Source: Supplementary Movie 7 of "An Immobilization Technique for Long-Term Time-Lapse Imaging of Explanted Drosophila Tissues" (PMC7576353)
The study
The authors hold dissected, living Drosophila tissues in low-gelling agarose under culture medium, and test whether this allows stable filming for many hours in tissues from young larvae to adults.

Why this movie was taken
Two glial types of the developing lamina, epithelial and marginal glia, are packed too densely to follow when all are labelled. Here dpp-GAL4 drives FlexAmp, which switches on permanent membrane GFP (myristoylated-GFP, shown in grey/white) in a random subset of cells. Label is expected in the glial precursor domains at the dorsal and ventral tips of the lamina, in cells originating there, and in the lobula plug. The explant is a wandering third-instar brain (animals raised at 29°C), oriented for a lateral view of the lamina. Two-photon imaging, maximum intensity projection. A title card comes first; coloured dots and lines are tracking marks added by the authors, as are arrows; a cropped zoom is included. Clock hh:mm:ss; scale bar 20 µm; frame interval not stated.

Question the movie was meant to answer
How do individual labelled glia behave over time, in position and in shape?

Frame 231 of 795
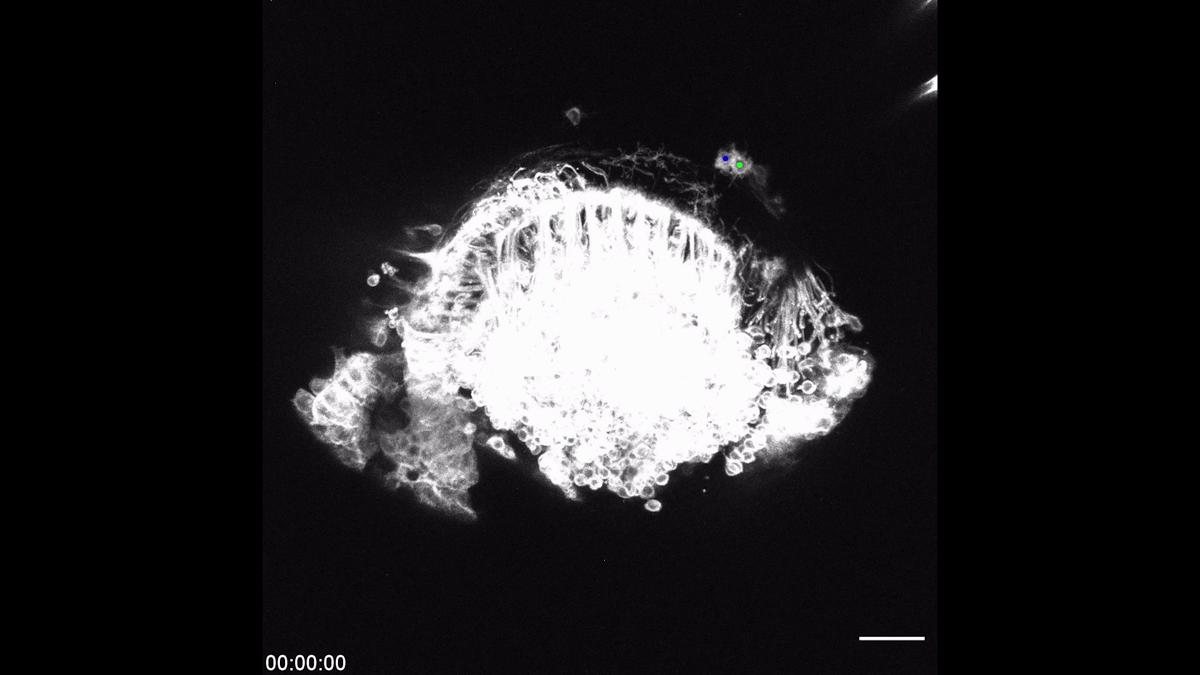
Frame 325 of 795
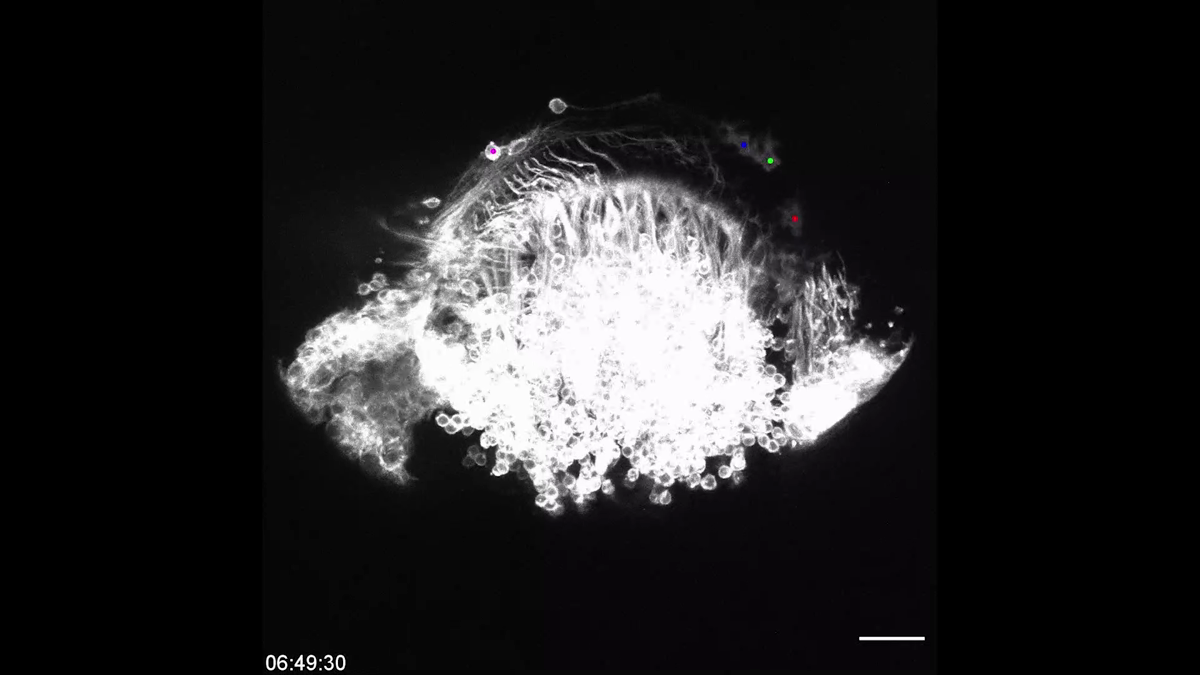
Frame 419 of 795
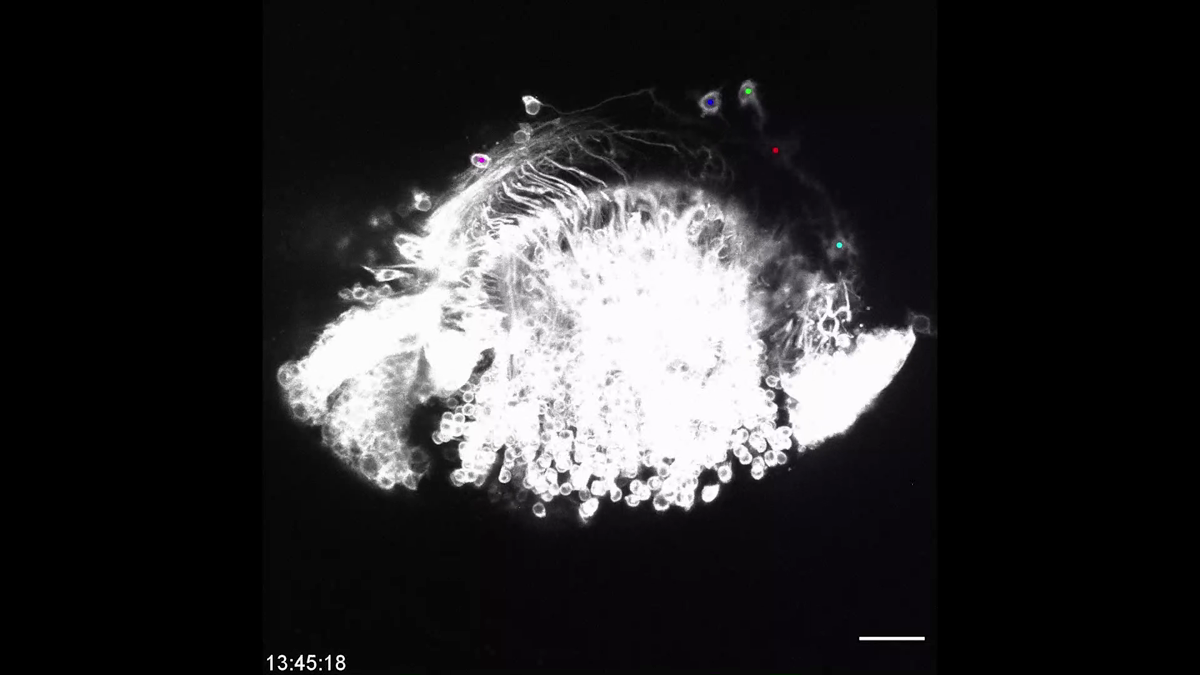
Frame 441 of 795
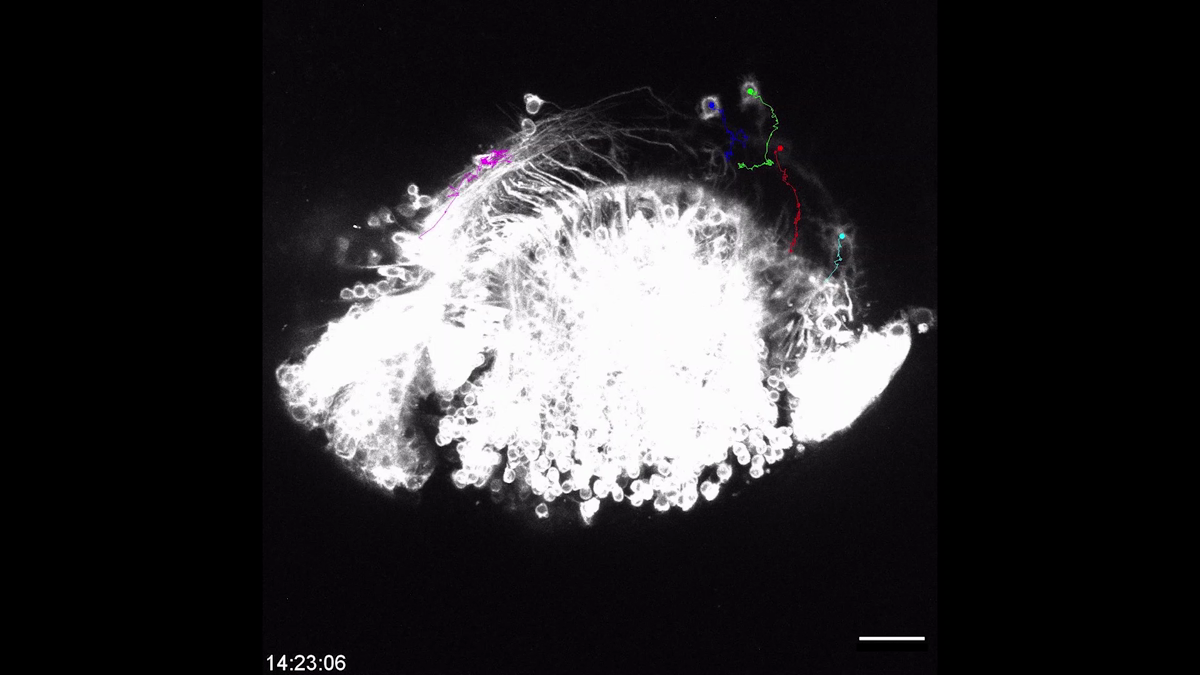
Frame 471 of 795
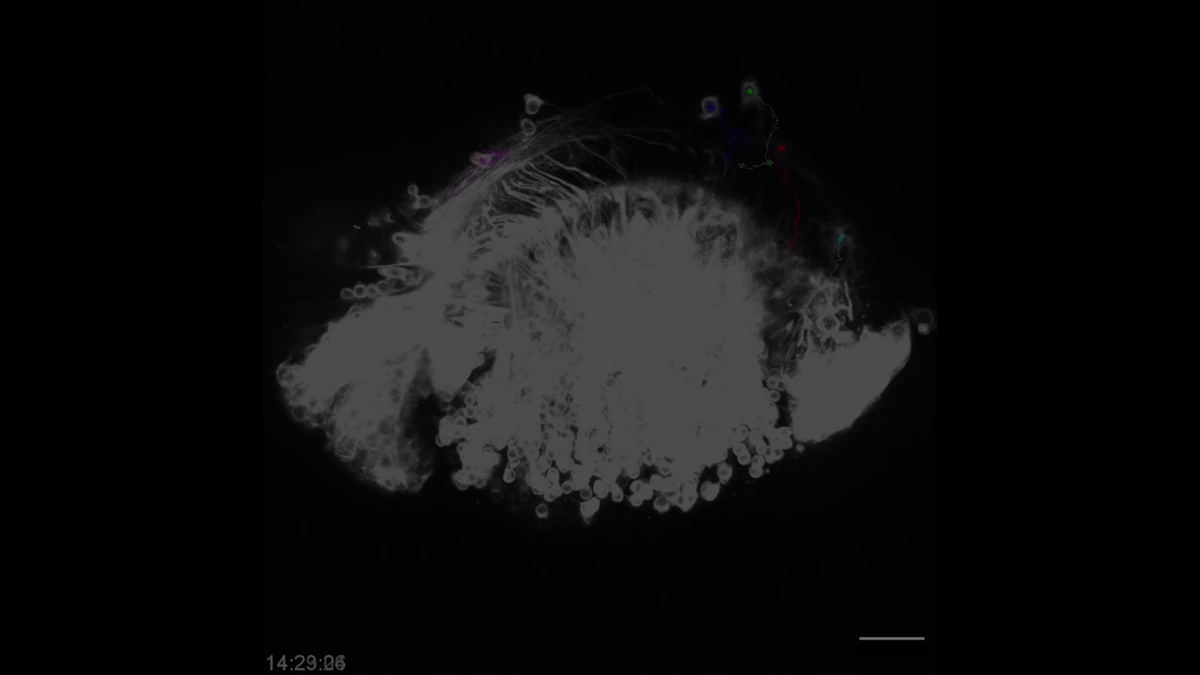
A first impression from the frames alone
An unmarked cell near the middle moves steadily toward the far flank, against the drawn route on that side, and keeps its spacing from a near-flank glial cell. Seen: this cell shifts about 15 µm toward the far flank over roughly 13 h, with little change in its distance from the plug. The tracked glia move in bursts, but this shift is nearly steady at about 1 µm per hour. The near-flank pair's inner member moves the same way over the later hours, so their spacing changes little between 04:05 and 13:45. The far-flank tracked cell slips back the same way but less. Inference: the cell may be a near-flank glial cell that has passed the middle, a neuron towed by its process, or a marker of sideways tissue shear. Shear would mean the near-flank advances include a shared sideways component and that the far-flank stall is partly an advance cancelled by drift. The notes mention the cell's long process but not its travel.

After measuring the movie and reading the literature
Neuron-like cell body slides away from its fibre
In one cultured fly larval brain, one round cell with a long thin process moved its body about 12-14 µm over half a day while a bend in that process stayed almost still, so the stretch between them lengthened; simple sideways tissue slippage does not explain all of this, but what moved the cell is untested.

Tests that could not be run come first: there is no neuronal or glial marker, no 3D data and no second sample with sparse label. Identity and cause are therefore untested, and everything below rests on one cell in one movie.

The unmarked cell moves as described: 14.4 µm toward the far flank between 00:56 and 13:45, about 1.06 µm/h, with a continuous kymograph. Steady describes the average only; hourly steps run from +0.8 to -2.5 µm.

The reader proposed a glial cell past the middle, a towed neuron, or tissue shear. The deciding test is what else moves. From 2.5 to 13.8 h the cell shifts -11.6 µm, but the kink in its own process shifts -0.3 µm, and no fibre template moves by more than -1.6 µm in that direction. The length from soma to kink, traced along the process, grows from 23.0 to 37.3 µm, and the kink track is the same from four starting frames. The process lies on the side opposite to travel. So the soma leaves a nearly stationary point on its process; whole-field shear and towing by the visible process do not fit.

One measurement goes against a purely private movement. After 6.8 h, five of six other followed cells also move left, by 2.5 to 10.3 µm, against 7.8 for this cell. Drift shared by cell bodies but not fibres is thus possible late, and the reader's suspicion about the far-flank slip-back is not excluded. It cannot explain the earlier phase, when this cell goes left and the measured others stay or go right, and the closest rounded neighbour does not follow later (0 to +2 µm). The constant spacing to the blue glial cell is incidental: opposite motion early, same direction late.

The shape is that of a neuron: round soma, one thin process, branched tuft at the kink. This is inference; late in the movie some tracked glia are round too. A depth change could also contribute in a projection, and the late process base overlaps a bundle.

The paper does not mention this cell in text, legends, Figure 3 or the supplement. Movie 6 is too dense for a repeat. The nearest paper opened describes retrograde axon extension in zebrafish, where somata move away from anchored axon tips. What remains is one probable fly example; two leading fly papers could not be opened, so absence from print is not claimed.

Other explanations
(1) Whole-field shear or drift as the main cause, ~5%: kink and fibres do not move with the cell. (2) Late shear confined to a cell-body layer, ~25% as a contributor after 6.8 h: for it, 5 of 6 other followed cells move left by 2.5-10.3 µm; against it, the nearest rounded neighbour stays (0 to +2 µm) and it cannot explain the early phase. So the first reader's idea that late near-flank advances share a sideways component, and that part of the far-flank slip-back is shared, is not excluded. (3) Towed by its process, <5%: visible process lies opposite to travel and lengthens. (4) Near-flank glial cell past the middle, ~15%: shape argues against; late in the movie blue and green also become rounder, so shape alone is not decisive. (5) Lawf neuron trailing its process, ~15%: possible from a near-flank origin, but the paper places Lawfs below the glia and depth is unknown; medulla or lobula-plug neuron equally open. (6) Passive push by growth or newborn cells: untested. (7) Different cells linked, ~2%: continuous kymograph. (8) Depth change appearing as sideways motion in the projection: cannot be tested.

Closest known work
Nearest opened: PMC5561127, zebrafish olfactory placode: somata move away from axon tips attached to the brain, so axons lengthen retrogradely, mainly by passive displacement; it also cites C. elegans amphid dendrites and other neurons whose bodies move away from the axon tip. Same: soma recedes from a near-fixed distal point and the process lengthens. Different: animal and tissue, a mid-process kink rather than a proven anchored tip, no force test, n = 1. What is left as new is one probable fly optic-lobe example. PMC7576353 (source): tangential Lawf migration in movie 6, citing Chen et al. 2016. PMC6554424 and PMC4958324, opened: migratory IPC progenitors and Dpp-expressing OPC subdomains; the passages read do not describe a soma leaving its process. PMC9507125: no match for my words. PMC8981590: only cites Hasegawa 2011 'Concentric zones, cell migration...', a title lead. PMC4842136 and PMC4338547 were not in the open collection, so main fly optic-lobe migration papers remain unchecked.

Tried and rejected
My earlier statement that the neighbour moves +3 µm in the opposite direction is withdrawn: it came from hand-centred windows; template tracking from two starts gives 0 to +2 µm, and a third start lost it before f411. My earlier 21.8 µm starting length is withdrawn, because at f245 the process was only visible to ~x 600 and the kink template was not on a visible kink. An outgrowth rate in the first 2 h is not claimed: the tip trace drops out at f281-291 and f409, and display/compression changes at f241-257. Tethering to blue: rejected, two opposing phases. Steadier than glia: not robust. Step correlation of cell with landmarks: -0.14 to 0.59, so some shared jitter exists. The claim that late shear is at most 30% is narrowed: it holds for kink and fibres, not for other cells.

